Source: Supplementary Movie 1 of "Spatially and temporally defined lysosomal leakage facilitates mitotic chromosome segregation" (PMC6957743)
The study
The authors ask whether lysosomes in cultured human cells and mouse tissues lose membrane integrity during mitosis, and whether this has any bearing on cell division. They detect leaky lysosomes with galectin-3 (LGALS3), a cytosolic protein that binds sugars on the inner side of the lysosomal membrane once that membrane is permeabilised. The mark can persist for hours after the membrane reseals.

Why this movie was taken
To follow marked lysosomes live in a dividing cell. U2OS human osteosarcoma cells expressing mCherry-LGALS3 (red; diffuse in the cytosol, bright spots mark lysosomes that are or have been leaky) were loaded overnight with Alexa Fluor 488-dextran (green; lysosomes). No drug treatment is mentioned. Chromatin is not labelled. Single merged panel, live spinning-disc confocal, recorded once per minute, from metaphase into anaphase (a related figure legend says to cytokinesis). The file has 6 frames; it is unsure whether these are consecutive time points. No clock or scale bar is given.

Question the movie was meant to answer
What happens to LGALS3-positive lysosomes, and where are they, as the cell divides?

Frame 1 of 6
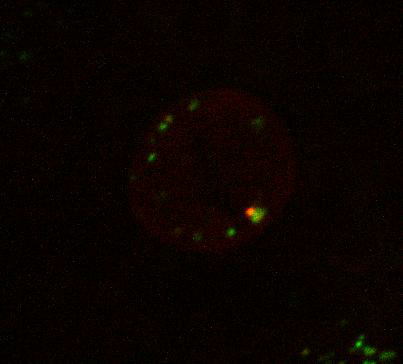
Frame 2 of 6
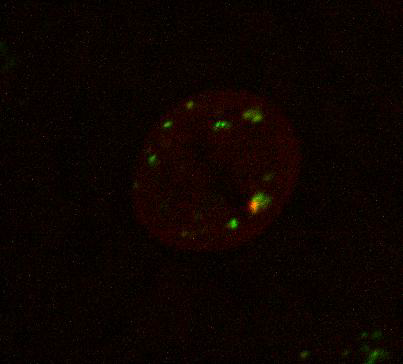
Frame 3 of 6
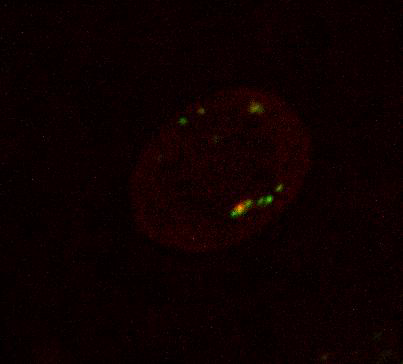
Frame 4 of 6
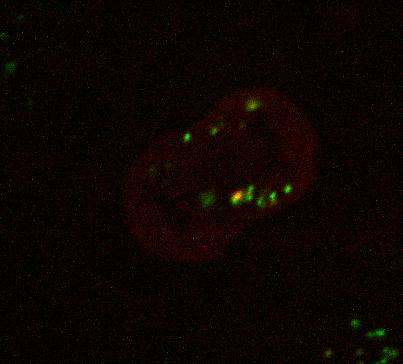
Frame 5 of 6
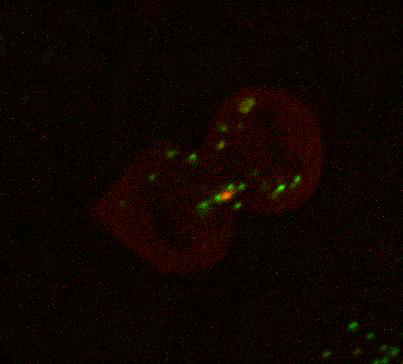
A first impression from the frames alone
The only strongly marked lysosome meets the plate's end in metaphase and stays at the equator when the chromosomes leave. Seen: the strong mark lies just beyond one end of the LGALS3-excluding plate in frame 1 and abuts it in frame 2, after the plate has turned slightly. In frame 3 two dark bands have separated, but the mark remains about midway between them. Known: the study reports leaky mitotic lysosomes touching chromatin. Inference: this could be docking at chromosome ends followed by release at anaphase onset, or chance, because the plate's end nearly reaches the cortex where most lysosomes lie. The mark is present from the start, so the movie does not time the leak.

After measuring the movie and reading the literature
Leaky lysosome left behind when chromosomes part
In one dividing human cell (1 of 1 filmed), the brightest leak-marked lysosome lies at the end of the chromosome plate and is left near the cell's middle when the chromosomes separate; the authors already arrow this lysosome, and several unmarked lysosomes are left in the middle too.

The test that would decide the matter, whether marked lysosomes touch chromosome ends more often than unmarked ones, cannot be run on one cell without a DNA label, and what comparison is possible does not favour a special role for the mark.

In this dividing U2OS cell one lysosome carries nearly all of the strong galectin-3 signal. The chromosomes exclude the diffuse reporter, so the metaphase plate shows as a dark bar about 90 px long. The first reader's description holds. In frame 1 the mark lies just beyond the lower end of the bar, with cytosol-level signal between them. In frame 2 the bar has turned by about 12 degrees and its end meets the mark. In frame 3 the bar has split into two fainter bands and the mark lies about midway. It later sits at the furrow and enters one daughter.

The chromosomes do most of the moving: the mark shifts 14 px while the bands end 63-75 px apart. No active release is needed. Nor is the mark alone. In frame 3, 5 of 7 unmarked lysosomes also lie between the bands, in 43% of the cell area. In frame 1 an unmarked lysosome is as near the plate as the marked one if dextran positions are compared. Of positions at the mark's depth, 3-9% are as near the plate. Position is seen; attachment, release and cause are untested, and the long-lived mark does not date the leak.

The source paper holds the core. Supplementary Fig. 1f prints these six frames and arrows this lysosome as chromatin-proximal and leaky. Fig. 1 draws leaky lysosomes at the plate ends and reports chromatin contact, telomere overlap and a fall in such marks by anaphase. Three details temper it. The stills are labelled 0, 2, 4, 5, 6 and 8 minutes, so intervals are uneven. A weak spot that the authors probably also arrow lies about 5 um from the dark bar. And the text says such lysosomes moved to the periphery or disappeared, while this one stayed 21-31 px inside the edge. Central clustering of endolysosomes in anaphase is described elsewhere.

The one other movie opened has no lysosome label, so repetition is untestable. I judge this a true observation, already shown in the source, with a minor nuance from a single lysosome.

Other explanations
1. Chance or geometry (about 55% for this cell). For: 9.2% (frame 1) and 2.7% (frame 2) of positions at the mark's depth are as near the plate; an unmarked lysosome lies 16-18 px away in frame 1 and 11-17 px in frame 2. Against: by red peak the mark is the nearest in both frames, though these are two linked frames of one lysosome.
2. General anaphase gathering of lysosomes at the midzone or furrow, regardless of leak (about 50% as a contributor to the equatorial stay). For: 5 of 7 unmarked lysosomes between the bands in frame 3, a string of dextran spots beside the mark, central clustering in HeLa. Against: 5 of 7 against 43% of area is too few to show enrichment, and the mark was near this place already.
3. Overlap in depth without contact (about 30%). For: no z information for this movie. Against: nothing in the file excludes it.
4. Splice or display artefact (below 5%). For: blocky compression, dimmer green in frame 3, uneven frame intervals. Against: the mark and dextran partner persist through 6 of 6 frames and in the authors' stills.

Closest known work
Nearest: PMC6957743 (source, opened): same cell, same lysosome; plate-end contact and loss in anaphase reported. Left over: only that this one mark stayed equatorial and did not approach the cortex in early anaphase.
PMC8414588 (review, opened): lysosomes 'dock' near (pro)metaphase chromosomes, leaky ones sorted randomly to daughters, lysosome clustering at the intercellular bridge cited. No live release at anaphase onset in the passages read.
PMC8781846 (passages opened): HeLa nanoparticle-laden endolysosomes cluster centrally in anaphase; LAMP-1 lysosomes near midzone microtubules cited. Covers the equatorial location; no leak marker.
PMC8909281 (passages opened): composition of mitotic lysosomes; restates chromatin-proximal leakage; no tracking in the passages read.

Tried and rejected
Threshold artefact in the frame 1-2 approach: rejected, five thresholds and line profiles agree. Frame 3 still in metaphase: rejected by two axial minima. Marked lysosome uniquely placed: not upheld; by dextran position it is second nearest in frame 1, and most unmarked lysosomes share the midzone in frame 3. My first report called it nearest of all 11 in frame 1; that list counted its own dextran spot and used the red peak, so I narrow it. A second movie with lysosomes: none described. Eight title-and-abstract searches found no paper on tethering and anaphase release of leaky lysosomes.

